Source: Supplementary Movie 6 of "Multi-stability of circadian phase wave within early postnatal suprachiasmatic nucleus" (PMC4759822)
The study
The authors image PER2::LUC bioluminescence in cultured slices of early postnatal mouse suprachiasmatic nucleus (SCN), the brain's circadian clock, perturb them with 6 h warm pulses (36.0 to 38.5 °C), and compare them with a mathematical model of the SCN.

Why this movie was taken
This is a numerical simulation, not microscopy. The model is a 60 × 60 square grid; each point is a clock-gene oscillator (seven variables, plus a coupling neurotransmitter) coupled to its four nearest neighbours, with no-flux edges. Endogenous periods are random, 23.3 to 24.5 h. Colour appears to show circadian phase on a cyclic scale; no colour key is visible. There is one panel. The printed clock gives simulation time, from 89 d 21 h to 94 d 8 h, roughly 1 h per frame. The run was already under way and had been perturbed once before. A second uniform perturbation (parameter k1b raised from 1.0 to 1.2 for 3 h, standing in for the warm pulse) falls between days 91 and 92. There is no physical scale.

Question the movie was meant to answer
What is the spatial pattern of phase before and after a brief perturbation applied equally to the whole grid?

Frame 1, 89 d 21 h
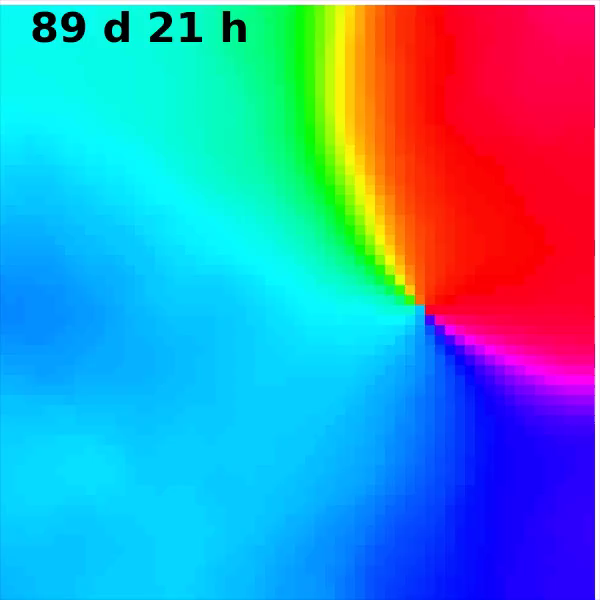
The system is a simulated sheet of 3,600 clock cells standing in for an SCN slice. Each cell runs a clock-gene feedback loop in which, as known for the real SCN, PER and CRY proteins suppress their own transcription over roughly a day. Each cell also releases a coupling transmitter that its four nearest neighbours sense. Endogenous periods differ by up to 1.2 h, so uncoupled cells would drift apart within days; local coupling pulls neighbours together, but nothing forces the whole sheet onto one phase. The experiment will briefly alter a clock parameter equally in every cell and ask whether the spatial phase order survives.

At present the cells are locally synchronized but globally out of step. Phase varies smoothly between most neighbours despite their random periods, which is evidence that coupling is working. Yet all phases of the cycle meet at one off-centre point, and a circuit around it passes through one complete cycle: a phase singularity. Much of the phase change is squeezed into two narrow seams meeting there, separating broad domains of similar phase. Such a point normally organizes a rotating wave, but one frame cannot show rotation or its direction. The earlier perturbation may have shaped this pattern; its origin is not visible.

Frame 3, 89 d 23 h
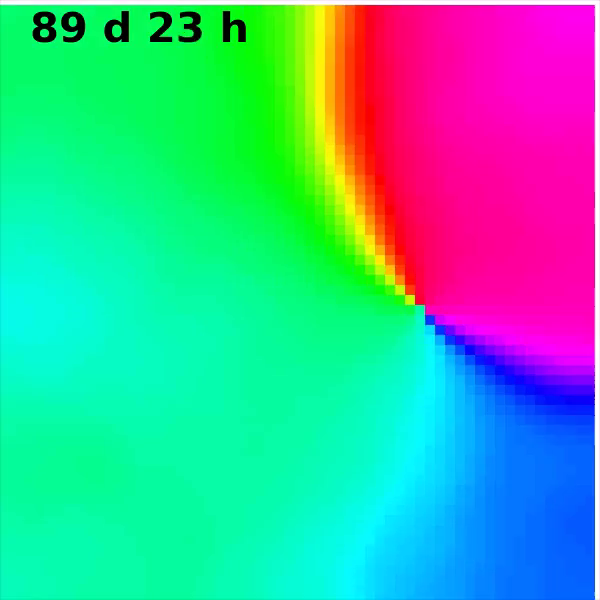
The clock cells are passing through their cycles in order around the singularity, so the point now shows itself as the pivot of a rotating phase wave. Phase bands sweep counterclockwise as displayed, while their meeting point stays in place. Nothing need travel with the wave: cells in each broad domain advance by roughly a twelfth of a cycle in 2 h, as expected for a near-24 h clock, and successive neighbours reach the same phase in turn.

Apparent wave speed therefore depends on how closely neighbours agree. Where phase is nearly uniform, a given phase crosses much of the sheet in 2 h; in the steep seams it shifts by only a few cells. A small patch in the largest domain keeps a slight lag, probably because longer-period cells cluster there and coupling only partly corrects them. The second perturbation has not begun, so this rotation is the baseline against which to judge it.

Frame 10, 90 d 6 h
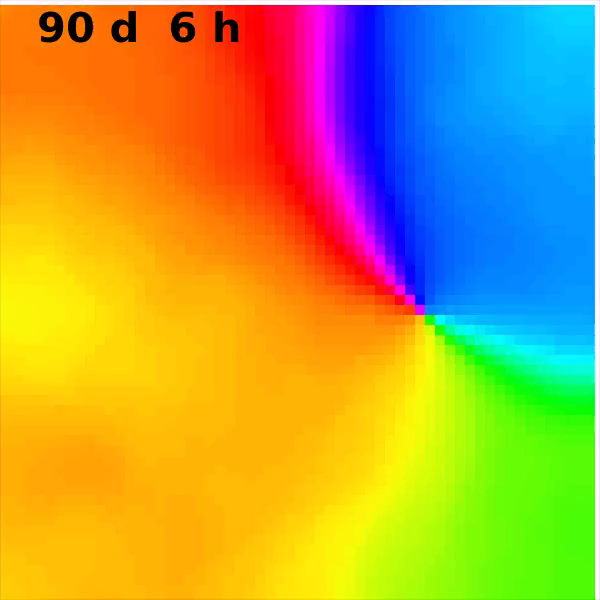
The clock cells are keeping their relative timing while the rotating wave completes a little under a third of a turn. Over these 7 h every domain advances by about 0.3 cycle, and the domain on the far side of the upper seam stays nearly half a cycle from the largest one. The pivot stays within about a cell of its starting place, the seams stay put, and the patch in the largest domain keeps its lag.

This interval alone is weak evidence for coupling: without it, even the extreme periods would separate by only about 0.35 h. The smooth order after 90 days is the stronger sign. At the pivot, inputs from oppositely phased neighbours probably nearly cancel, so those cells may oscillate weakly; a phase map cannot show this.

With near-antiphase domains, a uniform pulse would reach cells at different circadian times and so could shift them differently.

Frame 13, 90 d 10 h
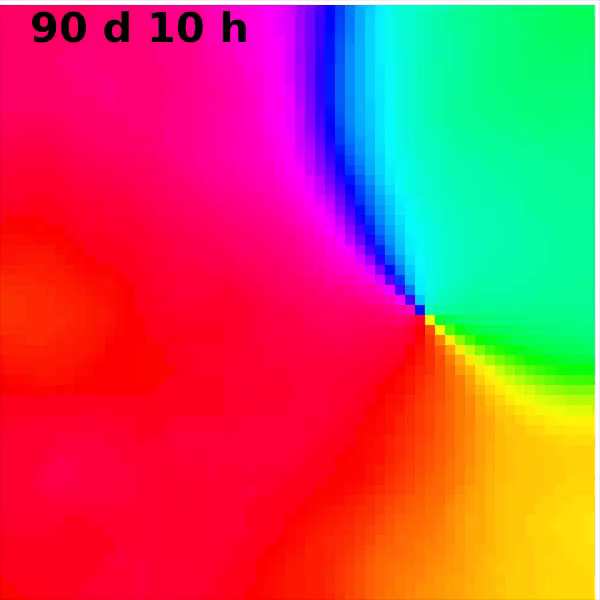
The clock cells are handing the same phase from domain to domain around the pivot, with no sign yet that the uniform perturbation has begun. In the 3 to 4 h since the last note each domain advances roughly a seventh of a cycle. The smallest domain, which adjoins the largest through a gentle phase slope, trails it by about 4 h and now has nearly the phase that the largest held at the start of this interval.

Within the largest domain, the lagging patch stays roughly an hour behind, while a smaller patch nearby stays slightly ahead. Because both hold their places, they probably reflect fixed clusters of longer- and shorter-period cells that coupling restrains but does not erase.

The stationary pivot also suggests why the domains do not simply merge. Local averaging can smooth neighbours, but it cannot remove a full cycle of phase around a point. The singularity would have to leave through an edge or meet one of opposite rotation, and none is visible.

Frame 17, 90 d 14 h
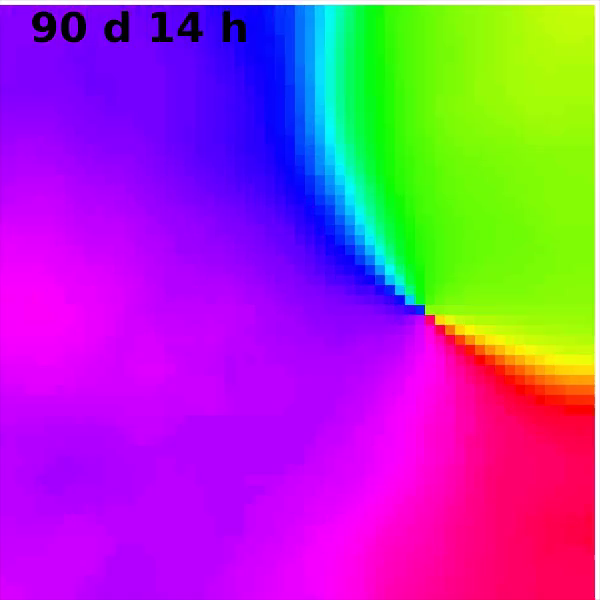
The clock cells are still running the same rotating wave, and every domain advances by about the same fraction of a cycle, a sixth to a fifth in 4 h. Relative timing is therefore preserved, and nothing yet looks like a response to the perturbation.

The full cycle around the pivot is shared out unevenly. Phase lag builds gently, by about 4 h, from the largest domain into the smallest. It then rises by 7 to 8 h across the lower seam and about half a cycle across the upper one.

Both seams tighten to a cell or two at the pivot and fan out toward the edges, since fewer cells share the same phase change closer in. Coupling probably flattens phase within domains but tolerates a steep step where neighbours' signals conflict. The lagging patch persists, supporting a fixed local period bias.

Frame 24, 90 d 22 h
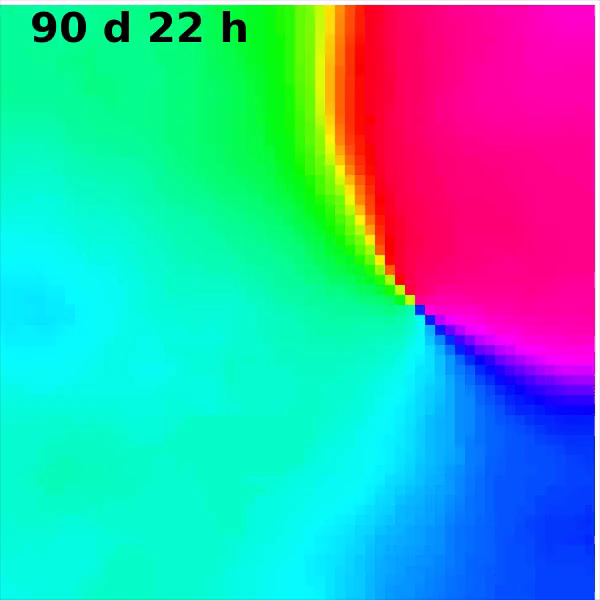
The clock cells complete the rotating wave's first full turn since the movie began, about 25 h ago, and they are still running freely, with no visible response to the perturbation. In the latest 8 h every domain advances steadily by about a third of a cycle, as a near-24 h clock should, so the wave's rotation period is essentially the cells' own circadian period.

Their relative timing has hardly changed. The smallest domain still trails the largest by 3 to 4 h, the domain across the upper seam remains near antiphase, and the pivot stays within about a cell of its place. The lagging and leading patches also persist. A full day without visible decay suggests that the singularity is a long-lived state of the coupled network, although slow drift over many days could go unnoticed.

Because all clock phases coexist, a uniform pulse starting soon would find some cells at every circadian time. Any unequal shifts would then probably come from the cells' phase responses rather than from unequal stimulation.

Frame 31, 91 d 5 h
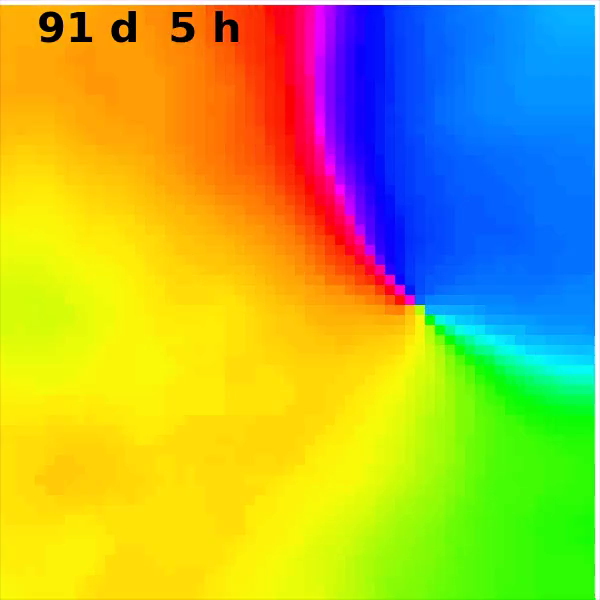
The clock cells carry the rotating wave through about another third of a turn, with no detectable sign of the second perturbation. Over these 7 h all domains advance together, and the hourly steps show no domain speeding up or stalling. The smallest domain still trails the largest by about 4 h, the domain beyond the upper seam stays close to antiphase, and the pivot stays within about a cell of its place.

The simulation has now entered the day in which the pulse falls, so its absence is not proven: a weak shift, or one shared by every cell, would leave this pattern intact. In the widely used seven-variable clock model, k1b sets how much activator is needed for Per/Cry transcription. If it has that role here, raising it would probably reduce transcription most in cells then making Per/Cry mRNA. The response to look for is therefore a change in the lags between domains, not faster or slower rotation alone.

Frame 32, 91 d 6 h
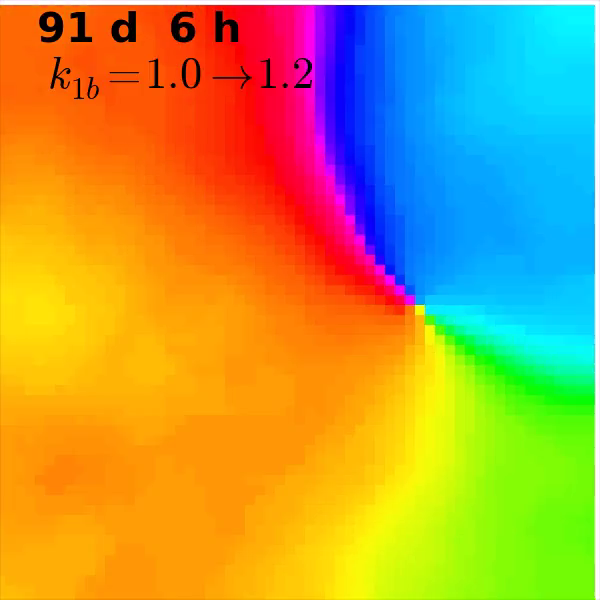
The uniform perturbation has just been switched on: the label k1b 1.0 → 1.2 appears at 91 d 6 h, so every clock cell now has the same altered parameter. The cells show no separable response yet. Each broad domain advances by about one twenty-fourth of a cycle, the ordinary hourly step. The smallest domain still trails the largest by about 4 h, the domain beyond the upper seam stays near antiphase, and the pivot holds its place.

A delayed response is plausible. If k1b governs activation of Per/Cry transcription, it changes the rate of mRNA synthesis first; mRNA, protein and nuclear repressor would then have to drift from their usual course before phase shifts noticeably. The domains meet the pulse at different circadian times, so the 3 h of altered transcription probably pushes them by unequal amounts. This frame gives the starting lags against which to measure that.

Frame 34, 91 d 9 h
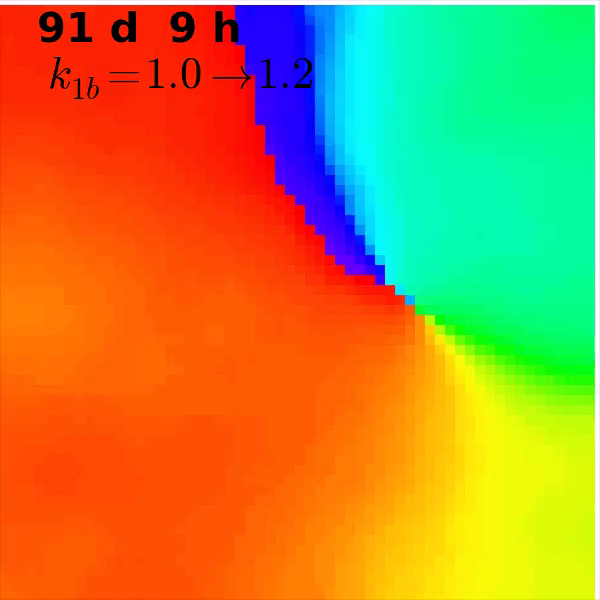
The clock cells are now responding unequally to the uniform perturbation, according to where each was in its cycle when k1b rose. In a little over 2 h, cells beyond the upper seam gain about 2.7 h of phase, faster than normal. Those in the smallest domain gain under 2 h, and those in the largest little more than 1 h. Seam cells just ahead of the largest domain instead gain 5 to 6 h, so their former gradient becomes a nearly uniform strip, facing delayed neighbours across an abrupt step of about a third of a cycle.

The break follows the line of cells that were at one particular phase when k1b rose: those just past it race, those just short of it almost stop. A split on a single phase suggests that phase is read by interpolating to the next landmark of expression, probably a peak. If so, the map spreads each cell's eventual shift evenly over the wait for that landmark, and cannot show how soon the molecules responded. Reduced Per/Cry activation probably shifts cells differently on the rise and the fall of transcription.

The pivot has left its post, moving three or four cells along the break, and near-antiphase cells now abut beside it.

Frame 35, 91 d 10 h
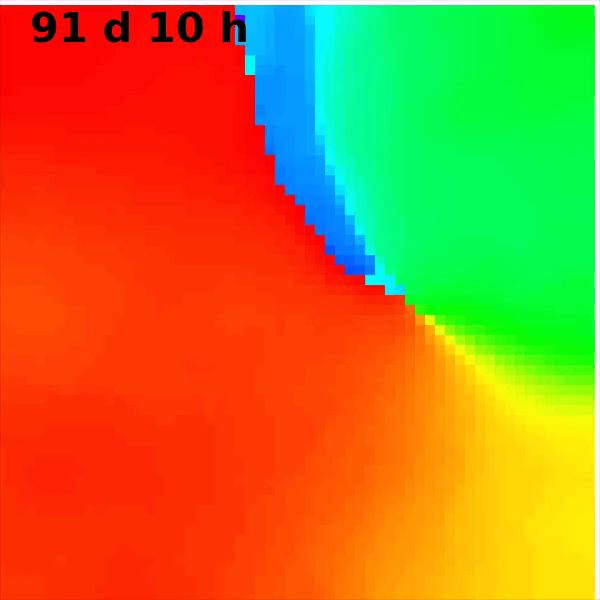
The clock cells keep separating along the break even though the k1b label has gone, and no domain changes pace as it goes. In this hour the cells beyond the upper seam gain about 1.35 h, still faster than normal, and those in the smallest domain a little under 1 h. The advanced strip gains nearly 3 h, while the largest domain gains about 0.6 h and its cells beside the break almost stall. The step widens from about a third of a cycle to well over 0.4.

Paces that ignore the end of the pulse may mean that an altered molecular state carries on without it. More likely they reflect interpolated phase: each cell is drawn as moving steadily toward its next expression landmark, early or late. Either way, strip cells are heading for that landmark much sooner than a normal cycle allows, and their neighbours are being delayed.

A few cells at the break now take different phases from their neighbours, and near the pivot the step reaches about half a cycle. There, phase can be joined by either route, so the singularity is no longer anchored: it is now about six cells from its old place, moving along the break toward the sheet's edge.

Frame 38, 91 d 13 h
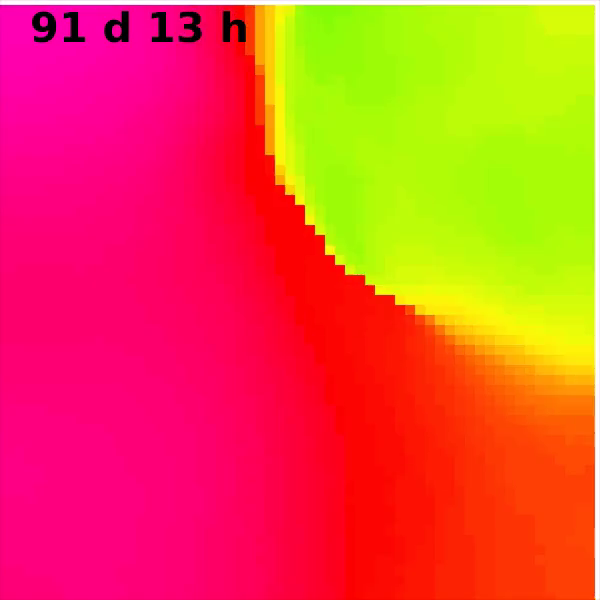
The clock cells have lost the phase singularity, and with it the pivot that sustained the rotating wave. The advanced strip ran at nearly three times normal speed and slipped past antiphase with the largest domain, so it no longer leads that domain but trails it. The switch came within the first hour, by 91 d 11 h. A circuit of the sheet now goes back and forth through about 8 h of phase without completing a cycle.

The strip has merged with the domain beyond it, which itself gained about 4 h. Largest-domain cells at the break barely advanced until they passed the reference phase, then resumed a near-normal pace; those farther away had passed it earlier, leaving a new gradient. That sequence is what interpolation to a delayed expression landmark would draw, so it need not mean that trailing neighbours are holding them back.

The singularity had been moving along the break, and no opposite partner appeared to cancel it. It most likely left through the nearby edge, although its last steps fall between hourly frames. With no cycle left to protect, coupling should now be able to shrink the remaining lags.

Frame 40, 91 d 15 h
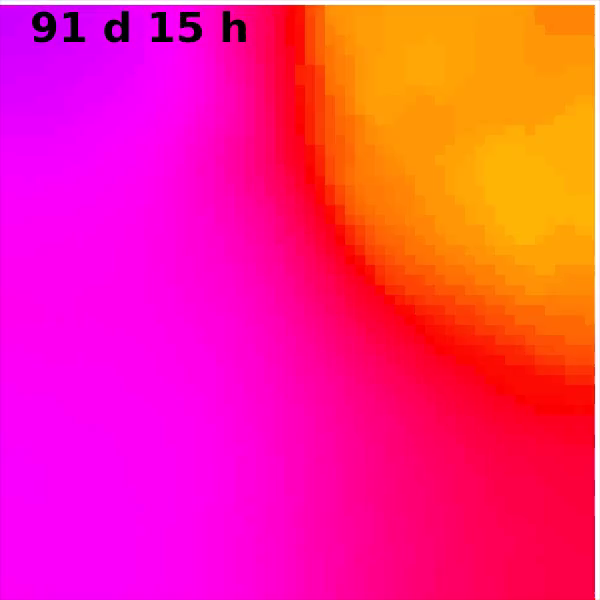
The clock cells are closing the break left by the pulse, as expected once no singularity held a full cycle in place. The late domain, formed by the strip and the cells beyond it, gains nearly 3 h of phase in about 2 h, while the largest and smallest domains gain about 2 h. The spread across the sheet therefore shrinks from over 8 h to about 7.5 h.

Catching up is fastest at the border: late cells beside the break gain roughly 5 h. Steps between neighbours of up to nearly 3 h halve in the first hour and fall to about half an hour by the second, as the border becomes a graded slope. These fast cells keep the pace they took at pulse onset and slow only on reaching the reference phase. The closure therefore probably completes shifts set by the pulse, rather than reflecting a fresh pull from the steepest neighbours, though coupling may smooth the result.

Phase now sweeps across the sheet into the late domain without circling. A small patch there lags by about half an hour, perhaps through longer local periods.

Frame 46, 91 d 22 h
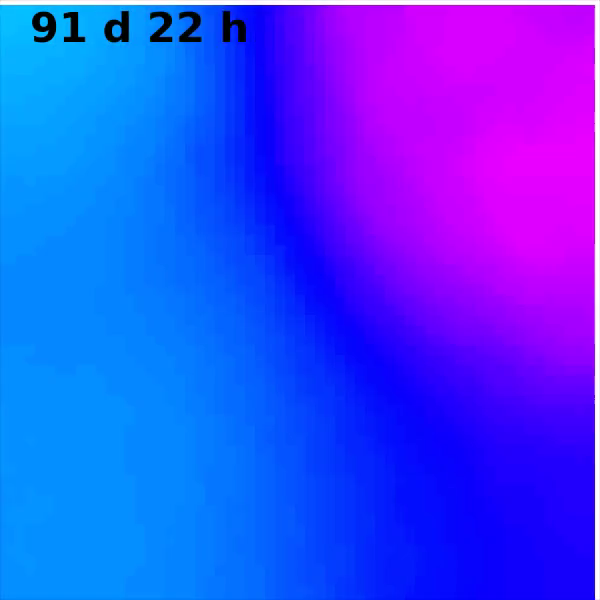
Every clock cell has now passed the reference phase once since the pulse, which shows what the pulse did: it gathered the whole sheet. Cells that occupied every part of the cycle before it all passed this phase between about 91 d 10 h and 91 d 18 h. The interior of the largest domain came about 2 h late and its cells beside the break about 5 h late. Those beyond the upper seam came about 2 h early, and strip cells, which had just passed it, came back after only about 10 h.

Old phases that cover a full cycle thus map onto a narrow range of new ones. That is strong, type-0 resetting, known from mammalian cells and tissues in other work [PMC5513448], and it leaves no full cycle to wind around a singularity. Coupling may contribute to the outcome here.

The cells now draw together more slowly: the late domain gains about 7 h of phase in about 6.5 h, the largest slightly over 6 h, and the spread falls from about 7.5 h to under 6.5 h. Most of this came before the last cells passed the reference phase. Phase sweeps one way from the largest domain into the late one through a broad border slope. The lagging patch persists, supporting a local period bias.

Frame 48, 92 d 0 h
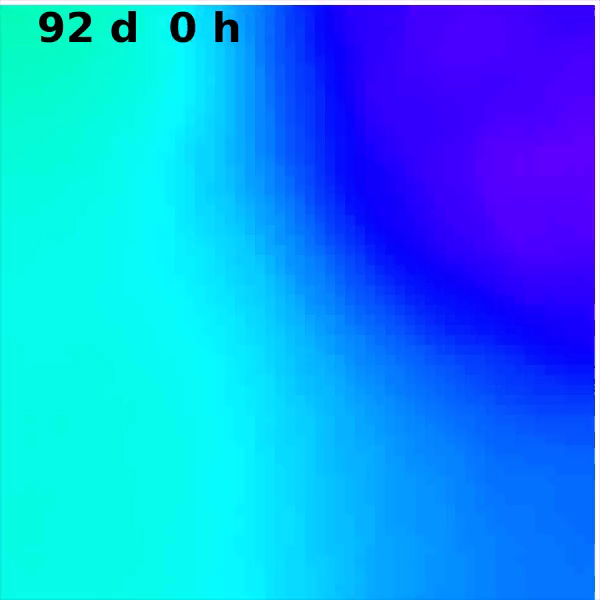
The clock cells now run almost as one: over about 2 h the largest, intermediate and late domains all advance by 2.1 to 2.2 h of phase. The full spread stays at about 6.4 h, and the late domain trails most of the largest by a little over 5 h. The intermediate cells still trail by about 2.5 h. Convergence has therefore nearly stopped, soon after the last cells passed the reference phase. That fits a shift imposed by the pulse and then completed, with coupling able to act only weakly on the shallow slope that remains.

The patch in the late domain keeps its lag of about half an hour behind its surroundings. This is what a local cluster of longer-period cells would produce, although a remnant of the pulse is not excluded.

Phase still passes one way into the late domain, crossing the shallow intermediate region quickly but moving only eight or so cells in 2 h through the steeper border. With no closed circuit of phase, no topological barrier protects this gradient; its persistence so far must rest on slow coupling, fixed period differences, or both.

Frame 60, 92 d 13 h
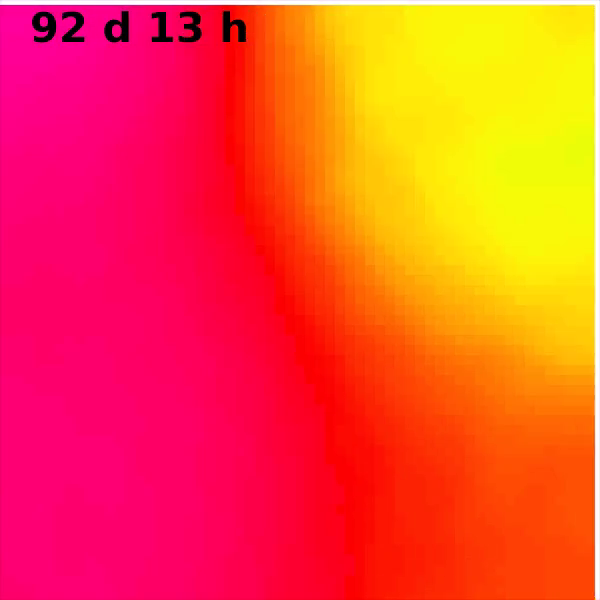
The clock cells have almost stopped drawing together: they now run as a frequency-locked sheet that keeps a smooth phase gradient. Over 13 h both the largest domain and the late domain advance by about 13 h of phase, so the total spread stays near 6.5 h. The late domain still trails the bulk of the largest by about 5.5 h, the intermediate cells trail by about 2.5 h, and the border slope keeps its place.

The pulse probably set most of this gradient, and once sharp mismatches were gone nearest-neighbour coupling could act only slowly on the broad slope. Fixed period differences could also sustain part of it, so the early expectation that coupling would soon shrink the lags looks too confident.

The lagging patch remains about half an hour behind, which again supports a local period bias. Phase still passes one way into the late domain without circling, so the pulse's removal of the rotating wave has lasted.

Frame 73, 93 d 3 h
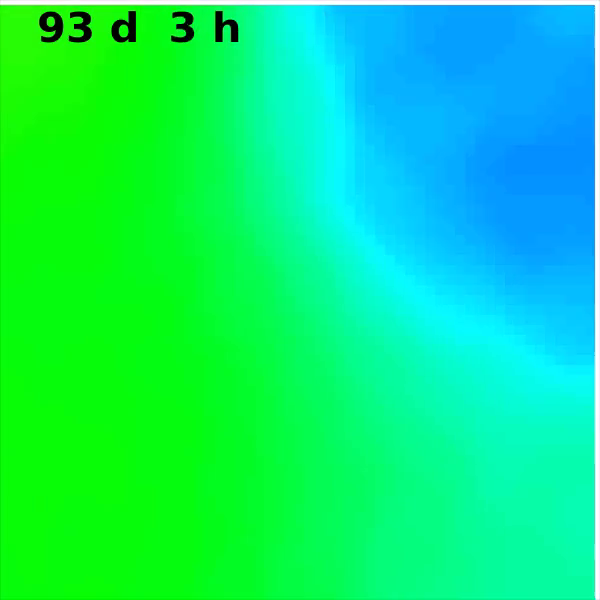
The clock cells are holding their new order: a one-way phase wave through a nearly locked sheet, with no clear further narrowing. Over 14 h all regions advance together by about 14 h of phase. The late domain still trails most of the largest by about 5.5 h, the intermediate cells trail by about 2.5 h, and the full spread stays near 6.5 h. These lags vary by only about 0.3 h through more than half a cycle, so any cycle-dependent swing in the gradient is small.

Each phase crosses the largest domain, slows in the border slope, then closes on the lagging patch at the sheet's edge about 6 h later. The patch remains about half an hour behind, again favouring a local period bias.

Neighbours on this slope differ little, so coupling probably erodes it only over many cycles, if period differences do not sustain it. No circuit of phase has re-formed: the pulse removed the rotation without producing global synchrony.

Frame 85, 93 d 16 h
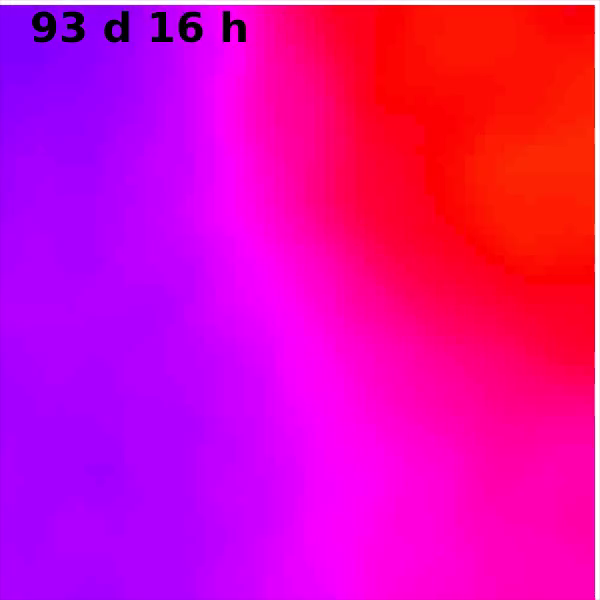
The clock cells stay frequency-locked, and their one-way phase order now survives passage through nearly every part of the cycle without measurable change. Over 13 h the largest, intermediate and late domains all advance by about 13 h of phase. The late domain still trails most of the largest by about 5.5 h and the intermediate cells by about 2.5 h, with the full spread near 6.5 h.

At either extreme, one corner of the largest domain stays at least half an hour ahead of its surroundings and the lagging patch about half an hour behind, probably because of local period biases. Such biases are less likely to sustain the lag between whole domains: if periods were assigned independently, they would largely average out over hundreds of cells. I now favour that lag as a remnant of the earlier wave and pulse, which nearest-neighbour coupling erodes too slowly to detect here. No phase circuit has returned.

